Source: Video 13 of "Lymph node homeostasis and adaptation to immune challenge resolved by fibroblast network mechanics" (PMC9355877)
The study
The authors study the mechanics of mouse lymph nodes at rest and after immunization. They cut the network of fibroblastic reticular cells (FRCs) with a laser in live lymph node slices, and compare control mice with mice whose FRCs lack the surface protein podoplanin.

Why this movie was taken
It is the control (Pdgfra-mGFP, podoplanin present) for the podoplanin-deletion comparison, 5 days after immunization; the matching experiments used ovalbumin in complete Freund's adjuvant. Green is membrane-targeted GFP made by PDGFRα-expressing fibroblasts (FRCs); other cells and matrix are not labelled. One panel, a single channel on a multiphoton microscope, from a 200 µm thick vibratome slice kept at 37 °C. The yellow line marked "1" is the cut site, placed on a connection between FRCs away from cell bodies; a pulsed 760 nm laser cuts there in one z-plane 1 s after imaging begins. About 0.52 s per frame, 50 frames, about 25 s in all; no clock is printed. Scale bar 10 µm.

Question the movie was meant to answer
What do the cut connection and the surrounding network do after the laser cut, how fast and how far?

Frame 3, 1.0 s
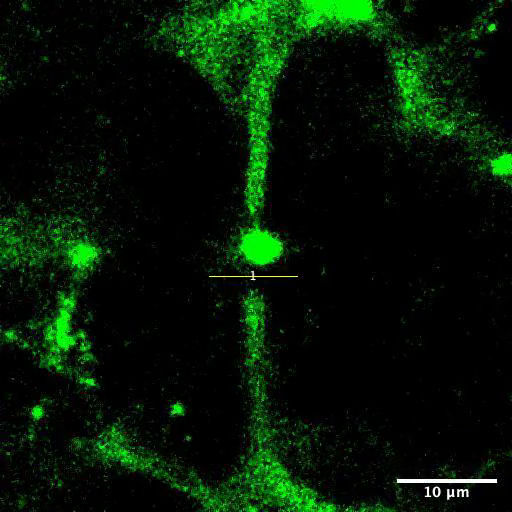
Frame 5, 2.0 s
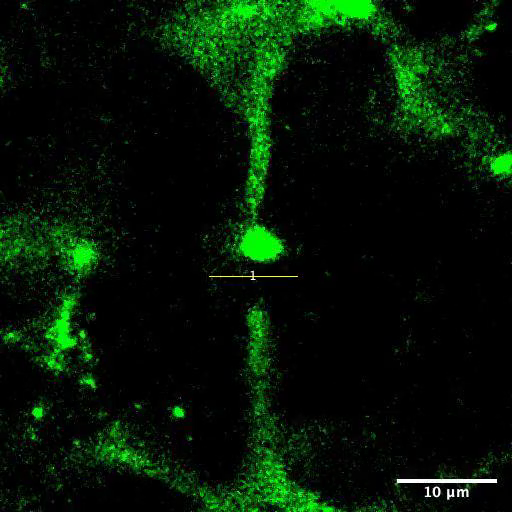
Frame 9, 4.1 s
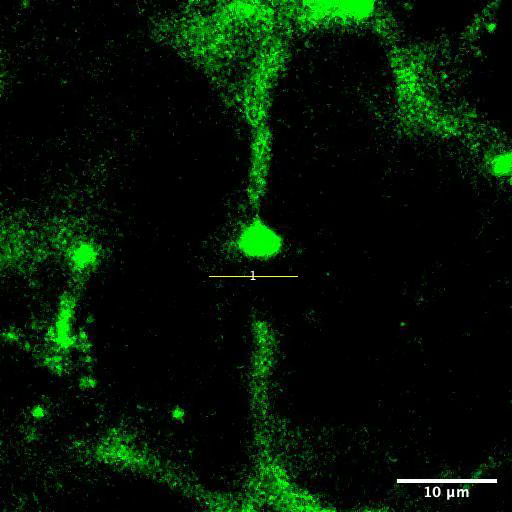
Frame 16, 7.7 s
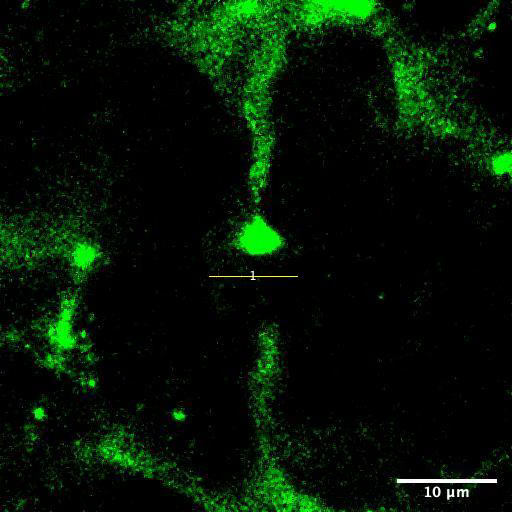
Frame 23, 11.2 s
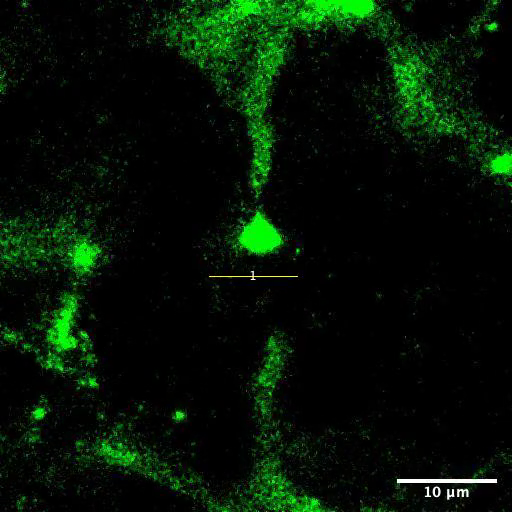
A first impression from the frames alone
Recoil separates into a fast anchor jump and a slower shortening of both processes by a similar fraction. Seen: the junction makes most of its displacement by 1.0 s. The process attached to it is then longer than before the cut and shortens by about a fifth to a quarter over the rest of the movie. On the expansion side, whose anchor moves only about 1 µm, the full-width strand shortens from 1.0 to 25 s by a broadly similar fraction. These are rough estimates, because the junction is diffuse and the full-width end is a judgement. Inference: lopsidedness lies mostly in anchor compliance, while slow shortening is a property of the strand itself, perhaps viscoelastic cortex or actomyosin. A gap width or single recoil speed mixes the two, and podoplanin could affect one more than the other.

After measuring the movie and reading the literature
Cut strand ends shrink slowly; anchors creep too
After one laser cut in a lymph-node fibroblast network, one anchor jumped about 5 µm within a frame and the visible strands then shortened by about a fifth, but anchors also crept slowly, and in the other five movies no well-tracked anchor made most of its move at once.

First, what could not be tested: the slow shortening is seen in one z-plane, without z data or marks on the strand, and its cause is open. The test that went against the claim is the anchor comparison: no other movie has a well-tracked anchor that moves mostly at once (0 of 5).

When this fibroblast strand is cut, the Y-shaped junction is released at once. Its edge moves 5.1 µm between frames 2 and 3 and about 2 µm more over 24 s; a 2D track gives the same 72% share. The cut end lags. The stub looks 17.1 µm long where 13.8 µm lay before, then returns to 13.8 µm, an 18-21% shortening at every threshold tried. On the other side the web moves 1.2 µm and the full-width strand loses 22-23%. The first reader's numbers hold.

The separation into fast anchors and slow strands is weaker. All four tracked landmarks jump and then creep, with time constants of 4-14 s; strand lengths fit 4.6 and 10 s. The two similar fractions also differ in kind. Measured to its terminal blob the upper process shortens 6%; the rest is full-width strand giving way to thread. On the lower stub a dim neck keeps its length after frame 7 while the bright end piece shortens. The stub loses light at least in proportion to length, so no compaction is seen. Tilt out of the plane stays open, and the 24% overlength suggests a moving branch point or tilt (inference).

Strand shortening itself does recur: in 2 of 2 other strands with a trackable tip, about 1.2 µm in Video 5 and 1 µm in Video 1 beyond anchor motion. An earlier misplaced track had said otherwise for Video 5. In both, anchor and strand move slowly together, which favours one shared relaxation. Three movies were not measurable, and no podoplanin effect can be read.

The source paper shows this cut in Fig 6i and measured landmarks away from it, not gap width. Its curves are already fast then slow, with podoplanin-deletion and ROCK-inhibition arms. It does not plot strand length. An immediate elastic and a later viscoelastic part of laser recoil are established in tendon fibres (PMC13734012), and stress fibres are fitted with a step plus relaxation (PMC4559901).

I conclude: a sound measurement of ordinary viscoelastic recoil with a geometry-dependent asymmetry in one cut. A separate strand property is unproven; fast volumetric imaging with marks along the strand would decide.

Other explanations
1. Out-of-plane tilt or material leaving the optical section (about 45% as a substantial contributor to stub shortening; compatible with the main explanation). For: light lost in proportion to length, dim neck, overlength at f3, sideways bend. Against: the end piece stays bright. Needs z-stacks, not available.
2. Y-branches zipping together, giving false lengthening of the stub (about 35% as cause of the overlength). For: open V with a hole before, flattened and closed after. Against: nothing to trace material by.
3. True viscoelastic or actomyosin shortening of the strand (about 40% as main cause of slow shortening). For: robust to thresholds; also in Videos 5 and 1; ROCK inhibition lowers published recoil. Against: no compaction, not uniform; published data are anchor displacement, so they do not test strands.
4. Damage or thread-pulling at the upper end: likely for about half of the upper 22%.
5. Bleaching shifting the ends: about 5%; relative thresholds 0.3-0.7 agree.
6. Repeated frames or whole-field drift: excluded as main cause here. Video 5 does drift: an off-strand cell moves 1.3 µm, which inflates its anchor motion but not tip relative to anchor.

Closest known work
Nearest: PMC13734012 (preprint; methods and results passages opened). Laser-cut tendon collagen; segment length immediately and at 300 s gives instantaneous elastic and later viscoelastic recoil. Same split; differs in being matrix fibres, without anchor versus strand.
PMC4559901 (passages opened): severed stress fibres, Kelvin-Voigt fit with non-zero intercept, time constant altered by myosin. Same kinetics; fibres within cultured cells, half the gap between severed ends rather than anchors.
PMC9355877 (source, opened): same cut shown; anchor displacement plotted, strand length not.
PMC6424563 (search hit, not opened): recoil of ablated epithelial junctions.
Left as new: only that FRC strand length changes slowly relative to its anchor, a quantity the paper does not plot.

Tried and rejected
Corrected on re-check: in checks my coordinates for the other movies were misplaced (sheet title offset, and in a check also scale). A check had said the Video 5 stub does not shorten (7.8 to 7.7 µm); with boxes and lines checked on the image it does, so I withdrew that claim. Anchor fractions changed little. The main movie used full-size coordinates and is unaffected. A check strand lengths are discarded. A junction template that hit the image border was redone. Mass-conserving contraction, at first suggested by a brightening end piece, failed with other bleaching references. A partly saturated reference in a check was not used. Checks crashed and were rerun.

